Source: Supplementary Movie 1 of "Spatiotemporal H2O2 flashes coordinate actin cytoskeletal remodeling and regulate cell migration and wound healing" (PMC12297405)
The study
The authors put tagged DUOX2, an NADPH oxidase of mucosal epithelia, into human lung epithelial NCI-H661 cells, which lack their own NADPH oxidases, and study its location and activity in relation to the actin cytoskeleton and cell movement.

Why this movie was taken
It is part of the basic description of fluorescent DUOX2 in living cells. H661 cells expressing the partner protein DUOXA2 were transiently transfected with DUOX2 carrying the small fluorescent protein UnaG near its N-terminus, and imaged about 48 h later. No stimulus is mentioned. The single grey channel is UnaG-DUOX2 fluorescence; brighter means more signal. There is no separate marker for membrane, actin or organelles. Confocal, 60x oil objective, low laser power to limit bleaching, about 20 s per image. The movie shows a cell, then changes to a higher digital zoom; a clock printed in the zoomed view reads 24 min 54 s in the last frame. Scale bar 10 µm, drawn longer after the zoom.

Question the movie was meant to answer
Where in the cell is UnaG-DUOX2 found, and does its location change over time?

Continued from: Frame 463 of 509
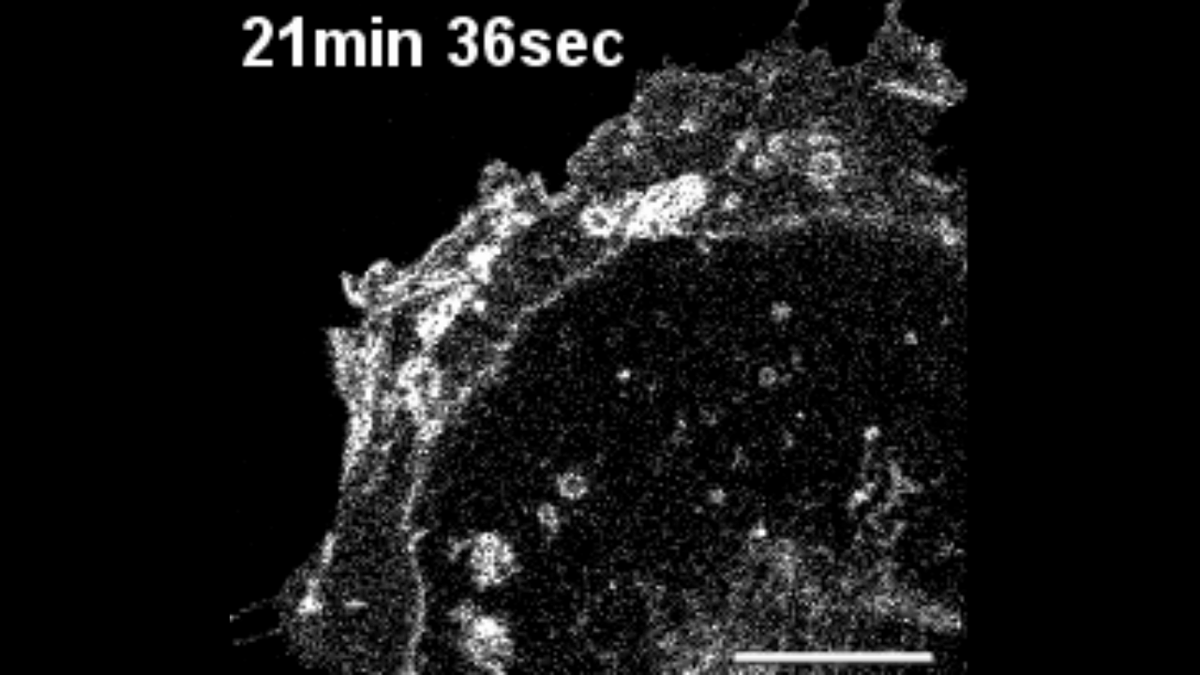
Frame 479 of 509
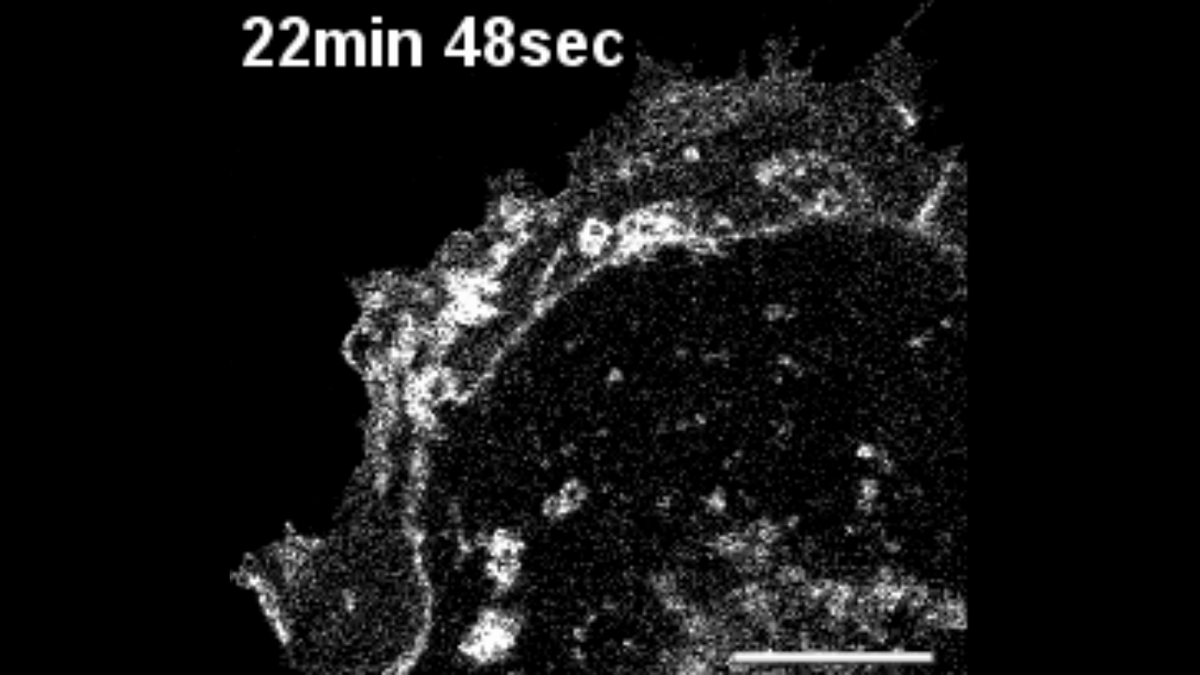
The cell packs its lateral folds tight, then begins to clear them. The parallel folds collapse into a dense granular mass by 21 min 54 s; by 22 min 48 s this has shrunk to smaller clumps with dim, spiky sheet outside, as if actin is spreading flat membrane again beyond the fold remnants. The ring below, which I called ragged, is round again at 21 min 54 s and still recognisable beside the body border, so it is a more durable compartment than I suggested, though not proven sealed.

In the upper lamella, the packed mass opens into thick-walled rings by 22 min 30 s, one standing alone at about 1.7 µm; none crosses the border. A straight strand 2–3 µm long branches from the border then, probably another surface crease. The lower lobe pushes out 2–3 µm with a bright rim while the adjoining flank retracts, so protrusion has shifted along the edge.

Inside, the two older rings draw together into a touching pair, possibly docked. The branched network becomes separate puncta, so any tubulation was brief.

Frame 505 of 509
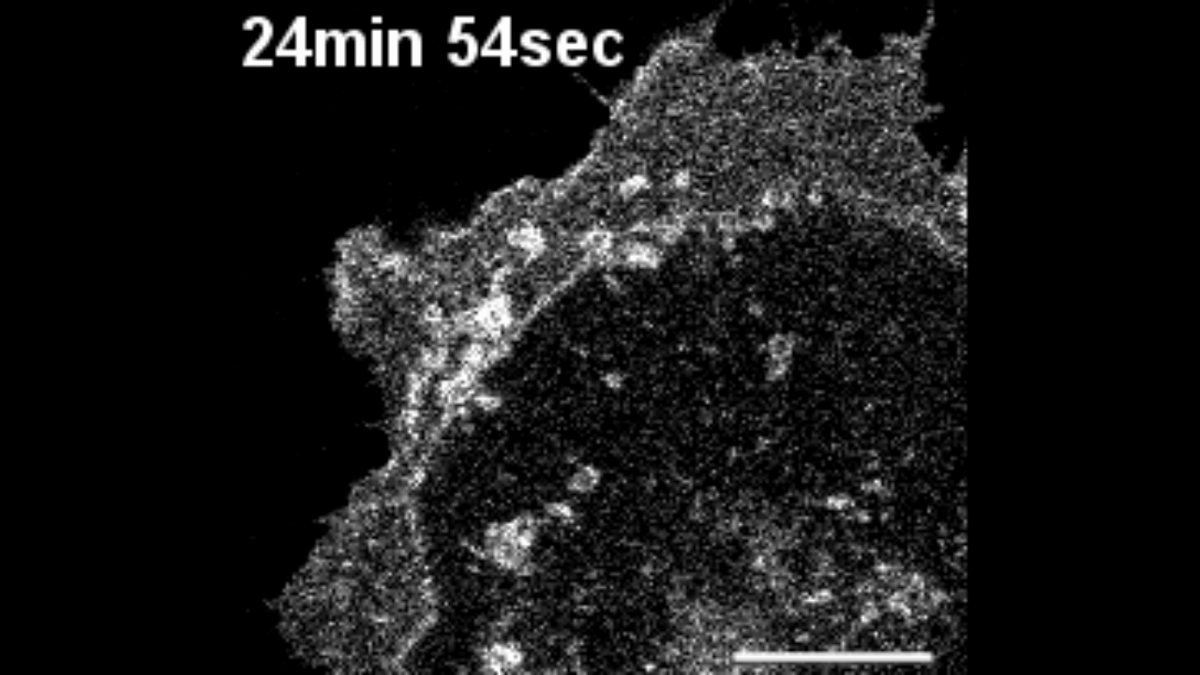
The cell clears most of its lateral and upper folds while spreading flat, DUOX2-bearing lamella beyond them. The dense lateral mass compacts, then drifts from about 3 µm to roughly 1 µm from the body border, near 0.01 µm/s, consistent with retrograde actin flow. A neighbouring cluster bulges across the border by 24 min 36 s and leaves a small piece just inside, a likely internalisation event. In the upper lamella, rings open into an arched line by 23 min 6 s, then shrink to small spots, so some rings there were probably open folds. The lower rim crumples, reforms along the flank and flattens, leaving little folded membrane.

The older internal pair separates into a ring and a smaller vesicle about 2 µm apart, arguing against completed fusion. Dimmer, filled rings partly reflect focus.

By 24 min 54 s a lateral lobe is ruffling again. DUOX2 thus persists on plasma membrane and vesicles, but is continually redistributed as membrane folds, spreads and probably enters the cell; its activity remains unseen.

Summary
DUOX2 sits in the cell's membranes and travels wherever they fold, spread or pinch in. The zoom replays the same cell from 4 min 48 s: its structures match the wide view at each clock time, so events seen in both views count once.

The cell stays in place while its edge repeatedly raises DUOX2-rich sheets that crumple into folds and 1–2 µm rings within minutes. Retrograde actin flow probably carries these toward the cell body at about 0.01–0.02 µm/s. Three transfers across the cell-body border stand out. A chain of compartments leaves the border by 11 min 42 s. A fold cluster raised at the upper corner at about 3 min drifts rearward, lies inside an unbroken border by 12 min 54 s and is 2–3 µm inside by 14 min 24 s. From about 18 to 21 min, a border mass gives rise to two clusters about 3 µm inside, at only about 0.006 µm/s. These are probably macropinosomes. From 16 min 12 s, two internal rings remain recognisable for several minutes. Most large folds clear after about 22 min, while flat lamella keeps its DUOX2 and small ruffles restart.

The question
The movie answers partly. UnaG-DUOX2 occupies lamellae, ruffles, thin protrusions and internal vesicles from frame 1 onward, and its location changes within minutes. Frame 211 shows surface and internal pools together, frames 329–355 a chain and a fold cluster passing inside the border, frames 399–419 persistent internal rings, and frame 505 spread lamella with few folds. Bright ruffles largely reflect packed membrane, so they do not prove local enrichment; a membrane-targeted sensor in the paper's Supplementary Movie 4 is also brightest at folded edges, though that sensor responds to H2O2 too. Without membrane, organelle or fluid markers, sealing, vesicle identity and secretory versus endocytic origin remain unproven. One overexpressing cell cannot show what is typical, although Supplementary Movie 5 shows another cell whose bright folds fade as its lamella flattens. Fluorescence does not report H2O2 production.

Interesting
1. Surface DUOX2 probably enters by constitutive macropinocytosis, which could move H2O2 release from the outside into vesicle lumens. I am moderately confident, because one fold cluster can be followed from lamella to cell interior. Add large fluorescent dextran and inhibit uptake with EIPA. Because DUOX2's N-terminal region faces outside, an impermeant anti-UnaG nanobody could separate open cups from sealed vesicles.

2. Internalised compartments behave differently: some stay for minutes a few micrometres inside, whereas one jumps about 3 µm between 14 min 42 s and 15 min and a carrier moves inward near 17 min. They may differ in maturity or motor attachment; in other cells, irregular, squeezed nascent macropinosomes do not fuse with one another (PMC8590015). Confidence is low to moderate. Image with Rab5, Rab7 and microtubule markers, with and without nocodazole.

3. Ruffling recurs along the same lateral flank. Actin signalling may persist there, and DUOX2-derived H2O2 might feed back on it, though this is speculative. Compare untransfected cells with cells expressing active or catalytically dead DUOX2, using actin, H2O2 and membrane reporters; the last would also test true DUOX2 enrichment.

